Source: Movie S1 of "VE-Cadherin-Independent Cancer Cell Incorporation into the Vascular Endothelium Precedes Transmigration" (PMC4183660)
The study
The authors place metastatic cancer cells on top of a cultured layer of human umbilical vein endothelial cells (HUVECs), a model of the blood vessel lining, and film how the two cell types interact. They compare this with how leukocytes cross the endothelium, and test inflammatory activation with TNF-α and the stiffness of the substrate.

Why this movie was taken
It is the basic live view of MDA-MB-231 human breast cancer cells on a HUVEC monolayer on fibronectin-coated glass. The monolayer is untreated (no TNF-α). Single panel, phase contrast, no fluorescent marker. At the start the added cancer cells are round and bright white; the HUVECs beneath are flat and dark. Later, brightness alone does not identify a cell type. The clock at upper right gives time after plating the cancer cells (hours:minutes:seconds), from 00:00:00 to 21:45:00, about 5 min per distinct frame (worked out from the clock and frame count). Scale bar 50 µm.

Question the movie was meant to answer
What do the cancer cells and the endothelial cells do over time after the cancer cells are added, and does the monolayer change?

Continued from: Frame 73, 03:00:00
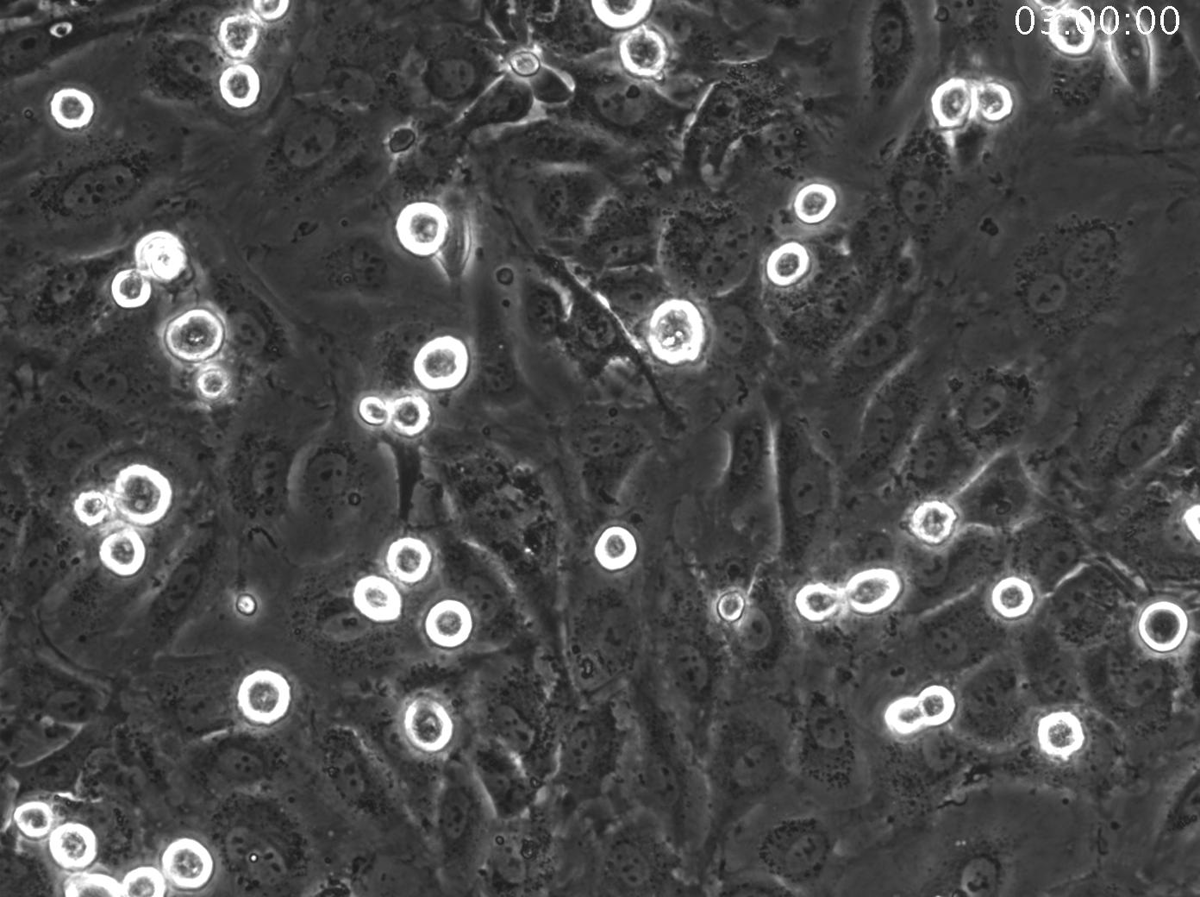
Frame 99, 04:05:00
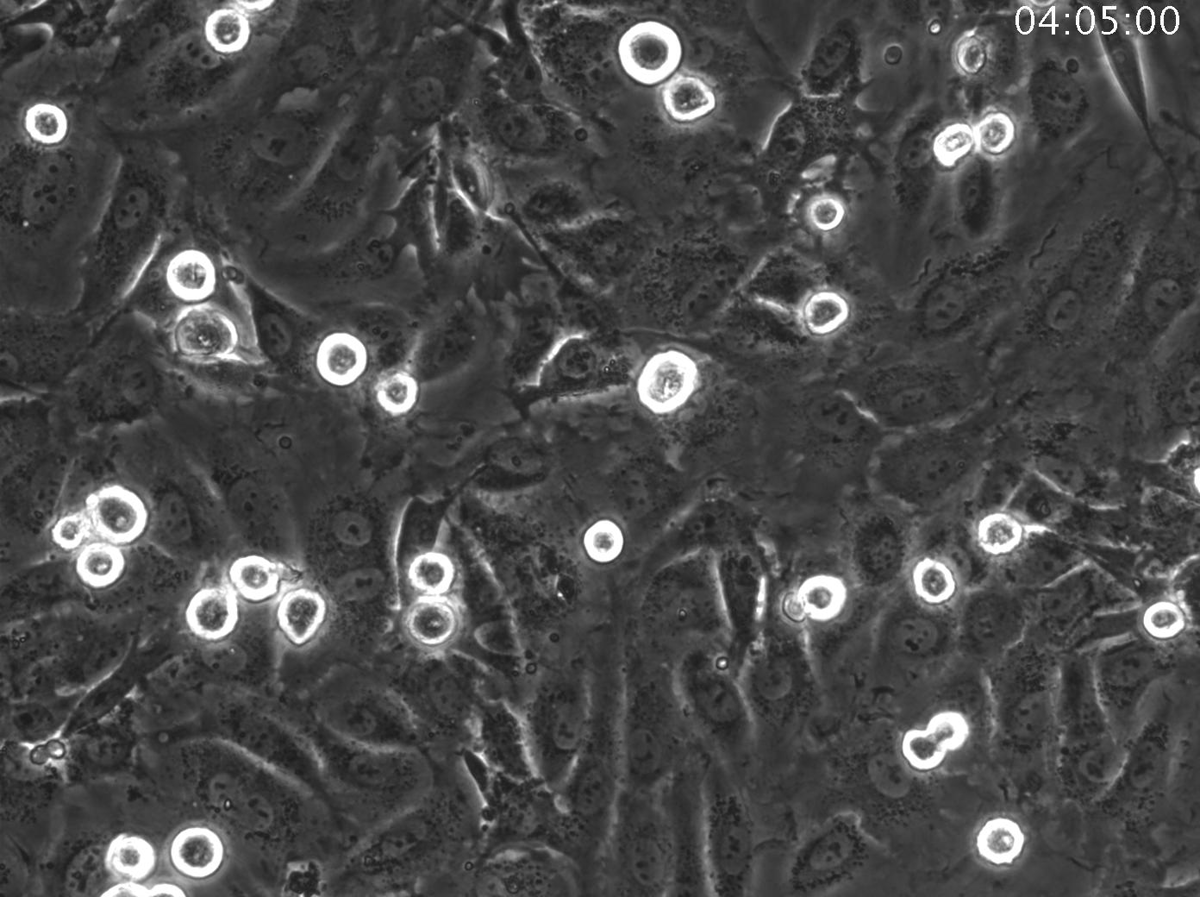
More cancer cells now turn contact into lasting spreading, though most still sit round on the sheet. The clearest is the round cell beside the tapered cell. It meets its neighbour by 3:10, loses its refractile shape by 3:22, then narrows to a lens among bright, streaked endothelial borders by 4:05. Integrin adhesion followed by wedging between HUVECs would fit, but depth is unresolved. In the old large cluster, the small cell flattens by about 3:32 and an angular veil persists beside its dimming neighbour.

Next to the earlier insertion site, one of a pair is lost from view by 3:22, and the dark process there broadens into a bright-edged polygon by 3:42. This may be that cancer cell spreading, a reshaped HUVEC or a small gap.

Other cells still bleb, and three converge into a loose trio.

The HUVECs become more angular and streaked in several places, suggesting local actomyosin retraction, perhaps in response to attaching cells. The sheet remains largely continuous.

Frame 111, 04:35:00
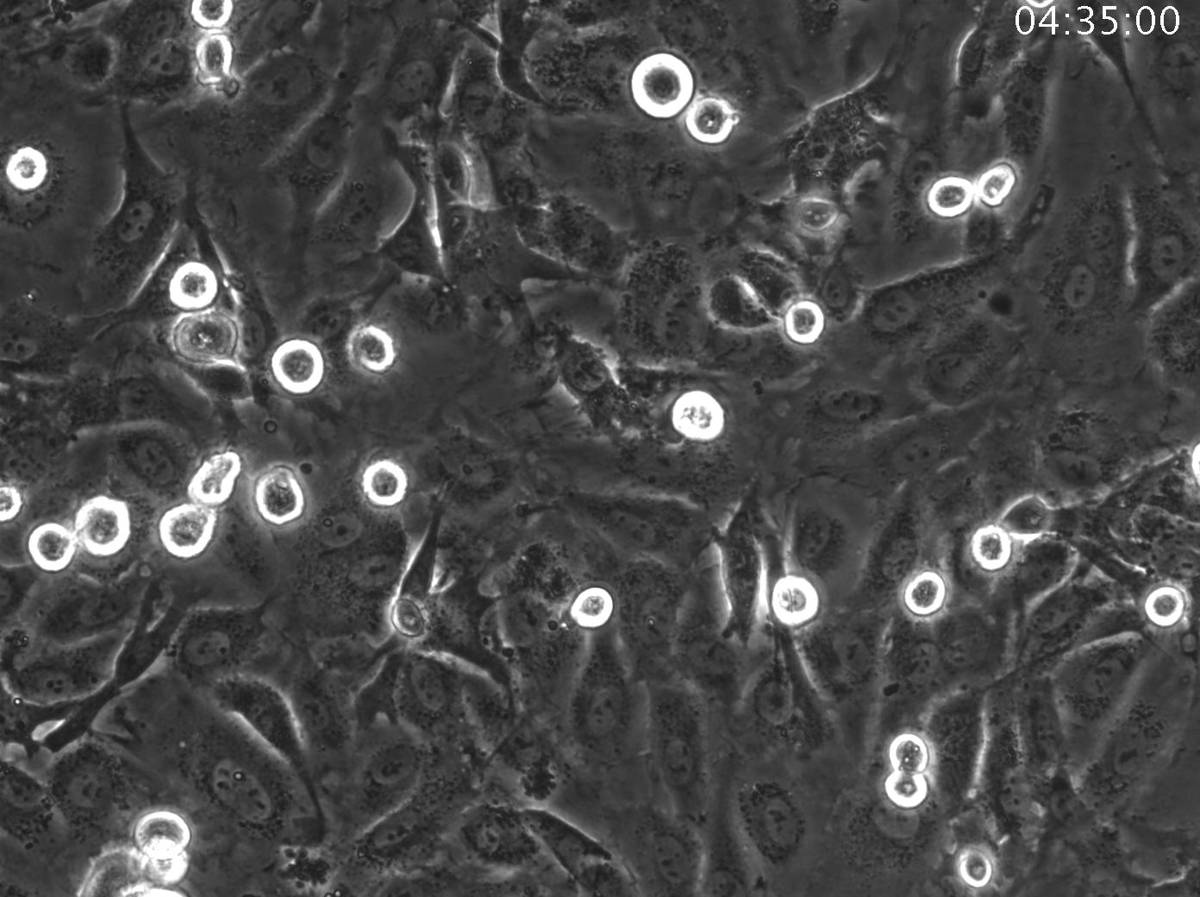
Attachment is taking hold cell by cell, and partners in contact do not commit together. In the pair beside the bright-edged polygon, one cancer cell loses its bright halo from about 4:15 and by 4:35 is a small, dim ring among tapered processes. Its partner stays round and moves off by several cell widths. Adhesion has probably overcome cortical tension in only one of them, and wedging between HUVECs is possible, though depth is unresolved. The round cell beside the star-shaped area dims to a lens from about 4:20, and another near the field's edge fades until it is no longer distinct by 4:35. Most others stay refractile; some still bleb, and clusters rearrange.

The bright-edged polygon narrows to a spindle, while the angular outline near the large central cell collapses into a granular, irregular body. The veil in the old cluster also narrows. These structures are therefore dynamic, through contraction or neighbouring HUVECs moving in, and do not establish stable gaps. Elsewhere, dark spindle-shaped cells stand out more, but the sheet remains largely continuous.

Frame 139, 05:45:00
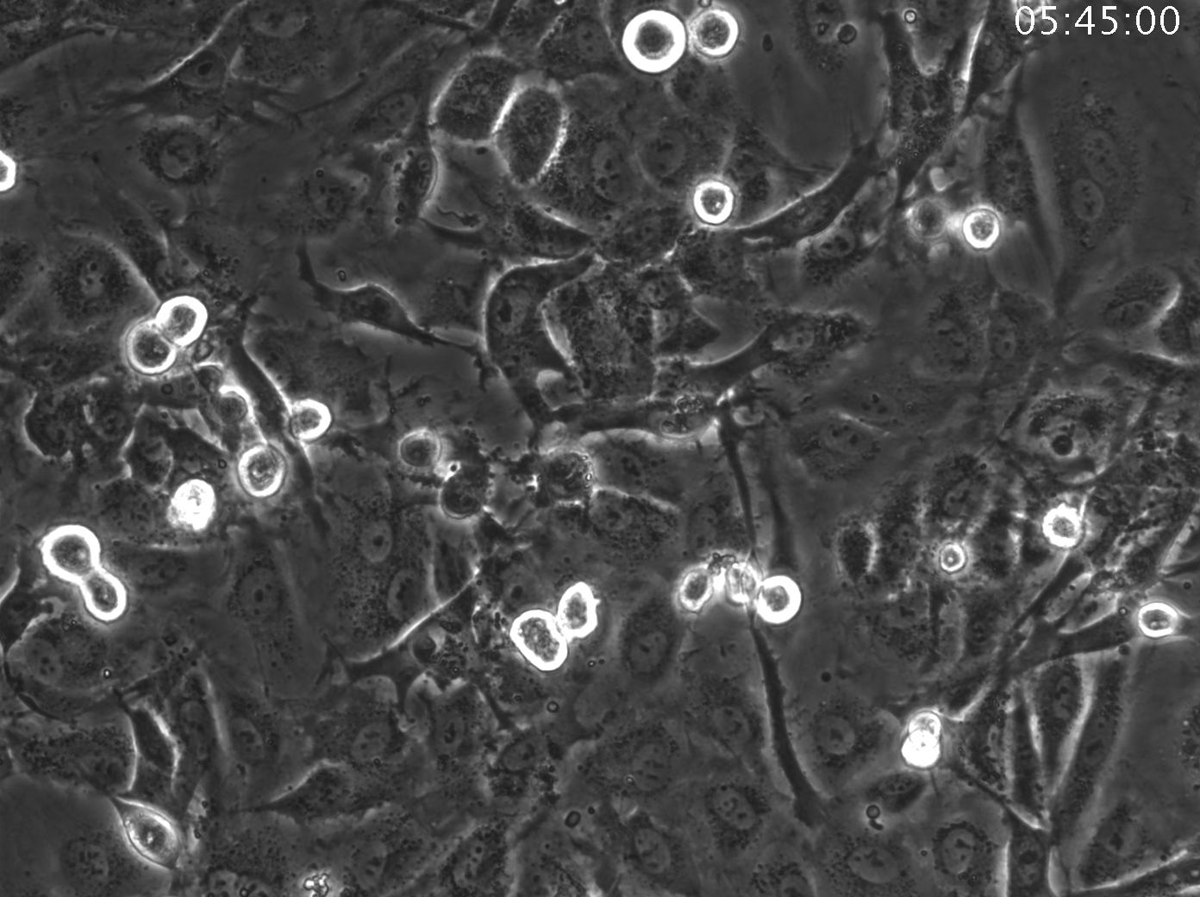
Round cells flatten and flat cells round up in the same interval. One cancer cell passes from round to spindle-shaped in a single sequence: beside a dark process it elongates by 4:47, tapers by 4:57, is a bright-edged lens by 5:10 and a long, dark spindle from 5:22 that does not round up. This fits integrin adhesion, polarisation and probably wedging among HUVECs, though depth is unresolved. The hazy cell next to it spreads into an angular patch by 4:47 but is round again by 5:22. The large central cell shrinks steadily and is no longer distinct by 5:35, probably flattened.

A refractile sphere no longer marks a cancer cell. A flat, granular cell, apparently a HUVEC, pulls in within minutes at about 5:07 and is refractile by 5:15. Two adjoining HUVEC-like cells, one fringed by bright retraction points at 5:32, are dark ovals sharing a bright border by 5:45, probably entering mitosis; neither has split. A dark, bright-edged spindle of uncertain type seems to round up between 4:35 and 4:42 and splits into two lobes at 5:27–5:32, which fits division.

HUVEC borders near the new spindle become jagged from 5:22, suggesting local retraction, perhaps opening small gaps.

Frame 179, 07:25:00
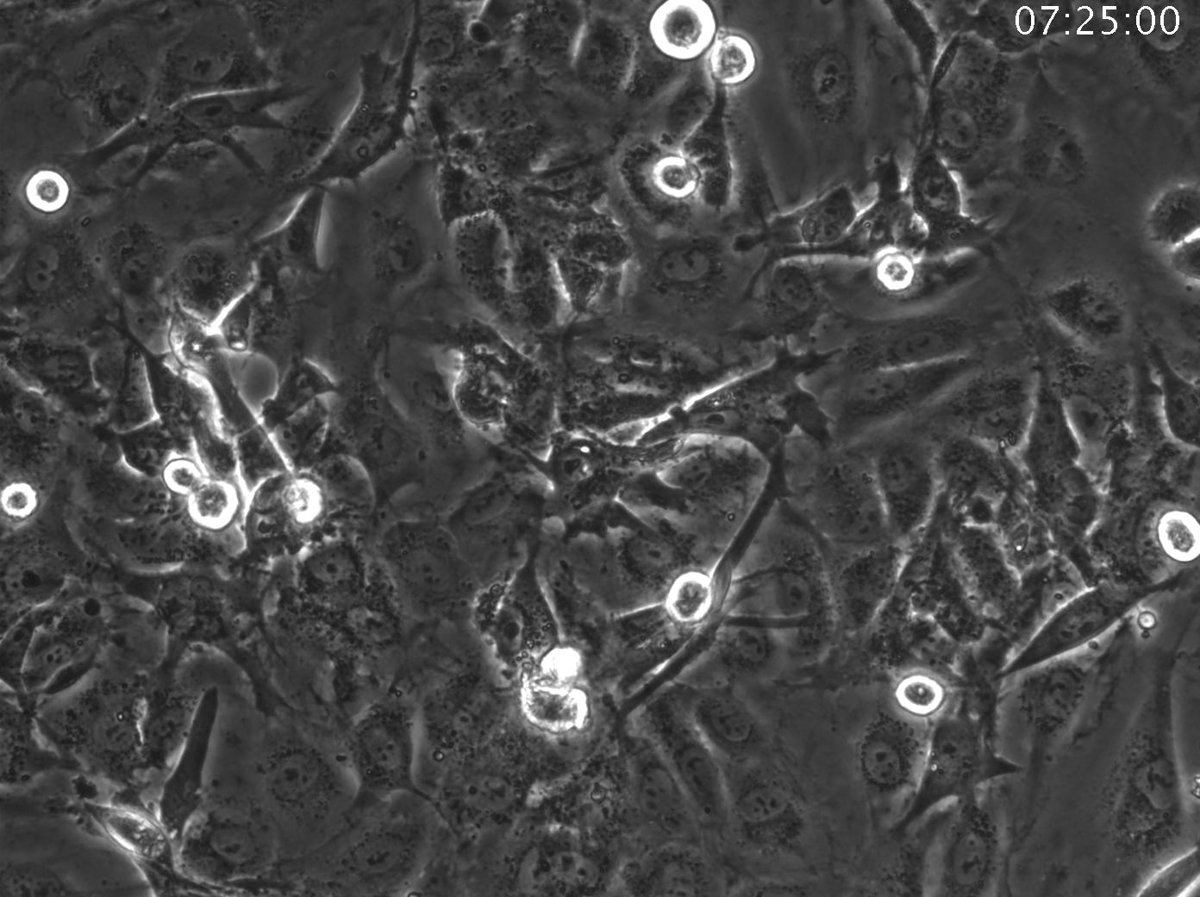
Lasting attachment now outpaces release, and fewer cancer cells remain round. In the upper pair beside the dark spindle, one cell dims by 6:02. Both have lost their refractile shape by 6:35, leaving bright-edged, branching margins, so partners can also commit nearly together. The hazy cell farther along narrows to a dark lens by 6:17, and near the jagged, star-shaped area a refractile cell dims from 6:52 and is no longer distinct by 7:25. Integrin-driven spreading, probably with wedging between HUVECs, would explain this, although depth is unresolved and detachment could remove some cells.

HUVECs divide in a burst. The two rounded neighbours split at 6:00 and 6:02 into four compact cells meeting at bright borders, after a bar of probable chromosomes shows in one of them; a third flat cell splits at 6:15. All six daughters flatten back into the sheet within about 45 min. The formerly flat, granular cell of the lower pair becomes dumbbell-shaped from about 6:10 without separating, and its partner breaks into ragged lobes at 6:32; incomplete division, blebbing or damage would fit.

Around the spreading cells, borders become streaked and long processes extend, suggesting local retraction. Small pockets near the upper pair may be gaps, but most of the sheet remains continuous.

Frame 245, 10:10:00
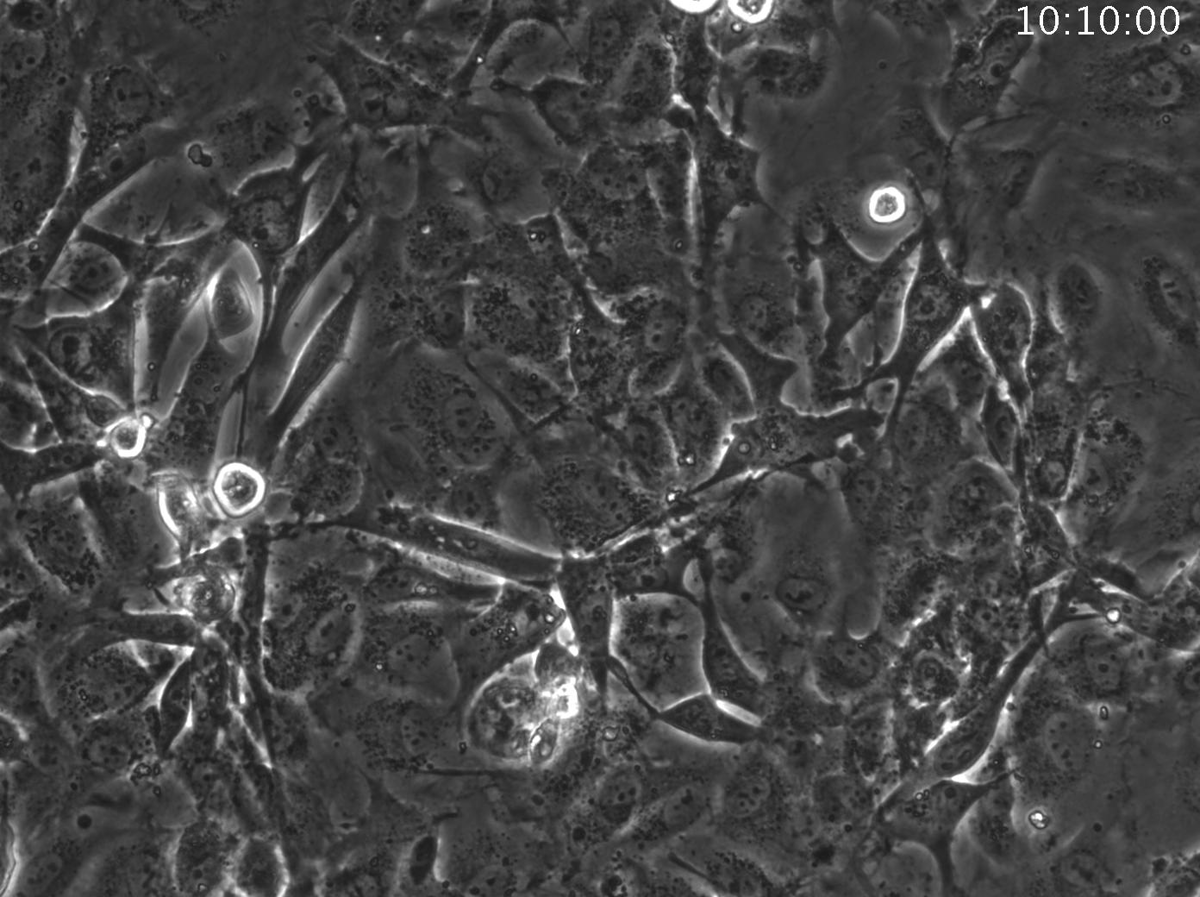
The endothelium is reorganising from a mosaic into flat islands separated by elongated cells, while nearly all the added cells stop being round: compact refractile spheres fall from about forty at plating to about a dozen at 7:25 and only a handful by 10:10. Long, dark spindles lengthen and line up end to end: a strand runs from the old cluster toward the centre from about 8:47, and branches on toward the far side by 10:10. Near the centre, spindles enclose a flat, granular cell, probably a HUVEC. Spread cancer cells crawling between HUVECs would explain this, with HUVECs yielding or elongating, but identity and depth are unresolved.

The round cell near the field's lower edge spreads raggedly by 7:52, and the one on the central spindle dims by 9:15 and is lost by 9:42. In the old cluster, smooth pockets widen around 8:47–9:15, perhaps exposed substrate or thin lamellae; a round cell there at 9:42 appears as a lens by 10:10.

The ragged lower pair becomes two distinct round cells by 8:20, making reversible blebbing likelier than damage then. By 10:10 one seems to flatten into a granular disc; it may be the cell that rose from the flat layer at 5:07.

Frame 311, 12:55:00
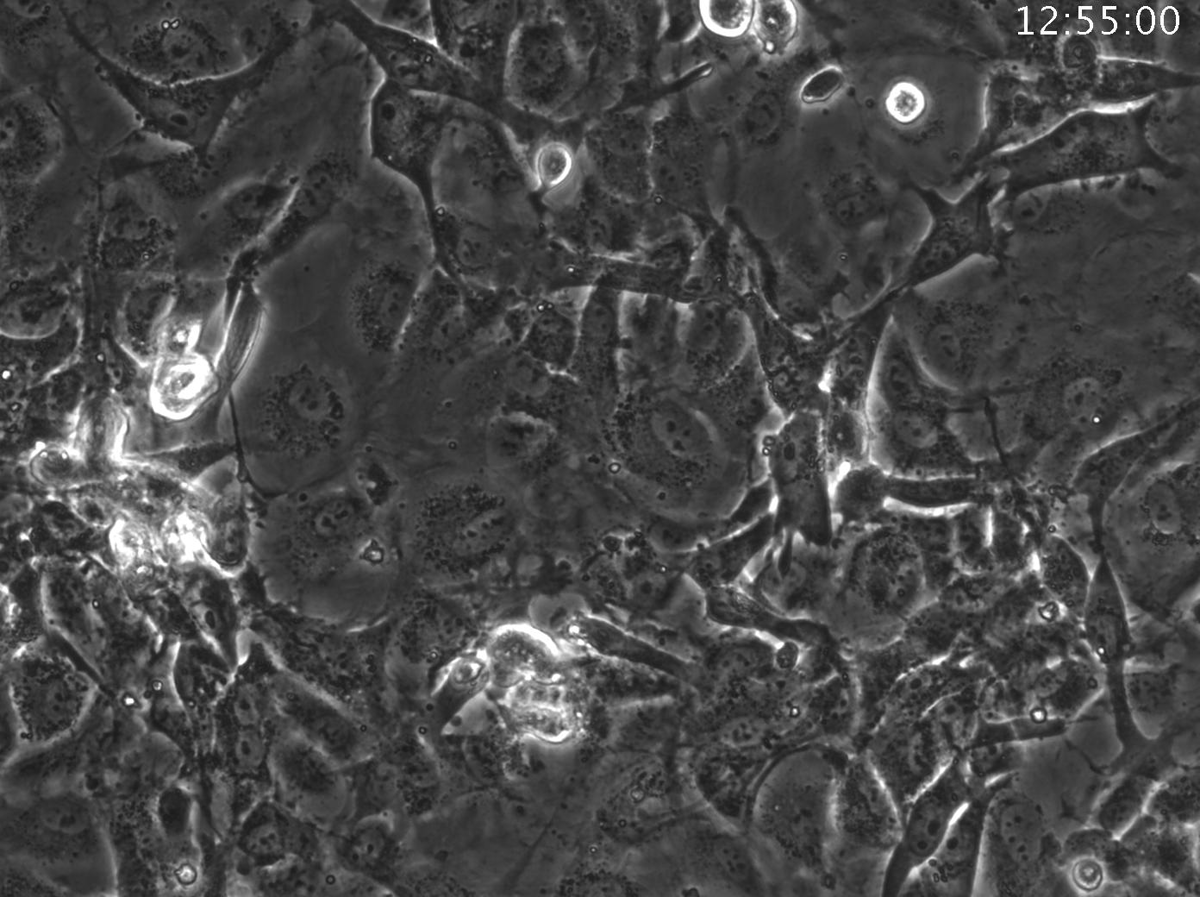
The mixed layer keeps rearranging: elongated cells move apart and gather elsewhere while flat, granular cells, probably HUVECs, spread into the space left. The strand from the old cluster toward the centre was transient. It shortens and breaks up between 10:37 and about 12:00, and dark, branched cells form a new arc on the far side of a widening smooth area by 12:55. That area becomes continuous with a broad cell around a granular nucleus, making thin endothelial lamellae likelier than bare substrate for at least some of the earlier pockets. Cancer-cell crawling with HUVEC spreading would explain this, but many elongated cells remain unidentified.

In the old cluster, refractile cells crowd into a ragged, bright pile by 12:55, probably overlapping on one another. Above it, an unusually large round cell is present from 11:27, stays round until about 12:45, then becomes smaller and lobed; mitosis, blebbing or damage would fit.

Cells within the layer round up too. One disc, at the site of a dark, angular cell, holds from about 11:55 to 12:20, turns ragged at 12:25 and is two bright-edged bodies by 12:37, probably a division. Another draws in from 11:32 and re-spreads into a tapered shape by 12:47 without visible division.

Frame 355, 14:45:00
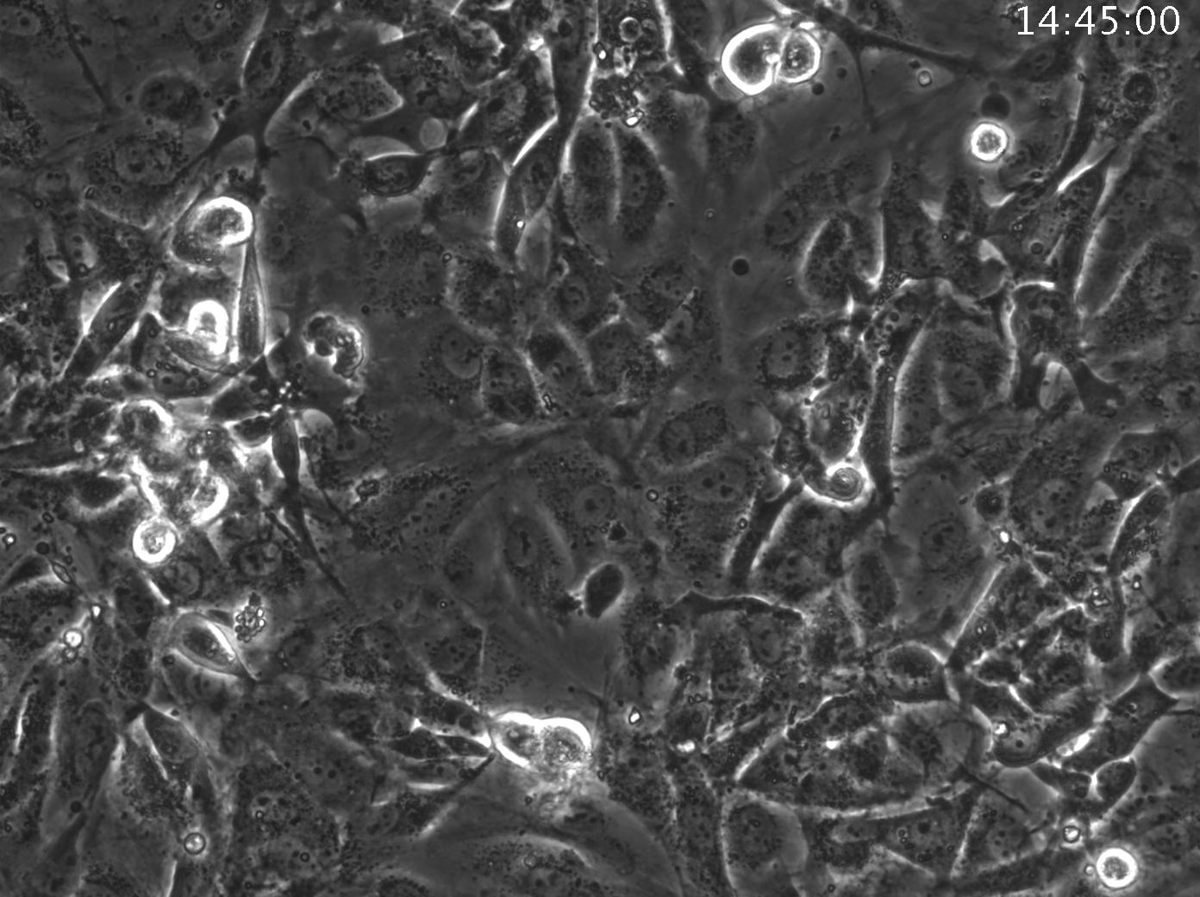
The mixed layer keeps re-sorting. Flat, granular cells, probably HUVECs, close up in the centre as the dark strand above them breaks apart by about 13:32, so these cells can still restore a continuous-looking mosaic. The elongated cells persist mainly around it, and their identity remains uncertain.

In the old cluster, the ragged pile loosens into separate rounded and angular cells by 13:50. This favours overlapping, living cells over wholesale damage, although several stay refractile and are not firmly spread. At its margin, dark branched processes extend over or between the flat cells from about 13:50. One cell stretches sideways by 14:07, gathers into a small star at its far tip by 14:25, and is a rounded, blebbing body there by 14:40. Its rear has probably been pulled forward and its adhesions released by actomyosin contraction. Death is possible, as knobbly granular bodies also appear elsewhere, but blebbing alone does not establish apoptosis.

The other ragged cluster compacts into two touching round lobes by 14:07, while the upper round pair barely changes. Adhesion therefore remains uneven after 14 hours.

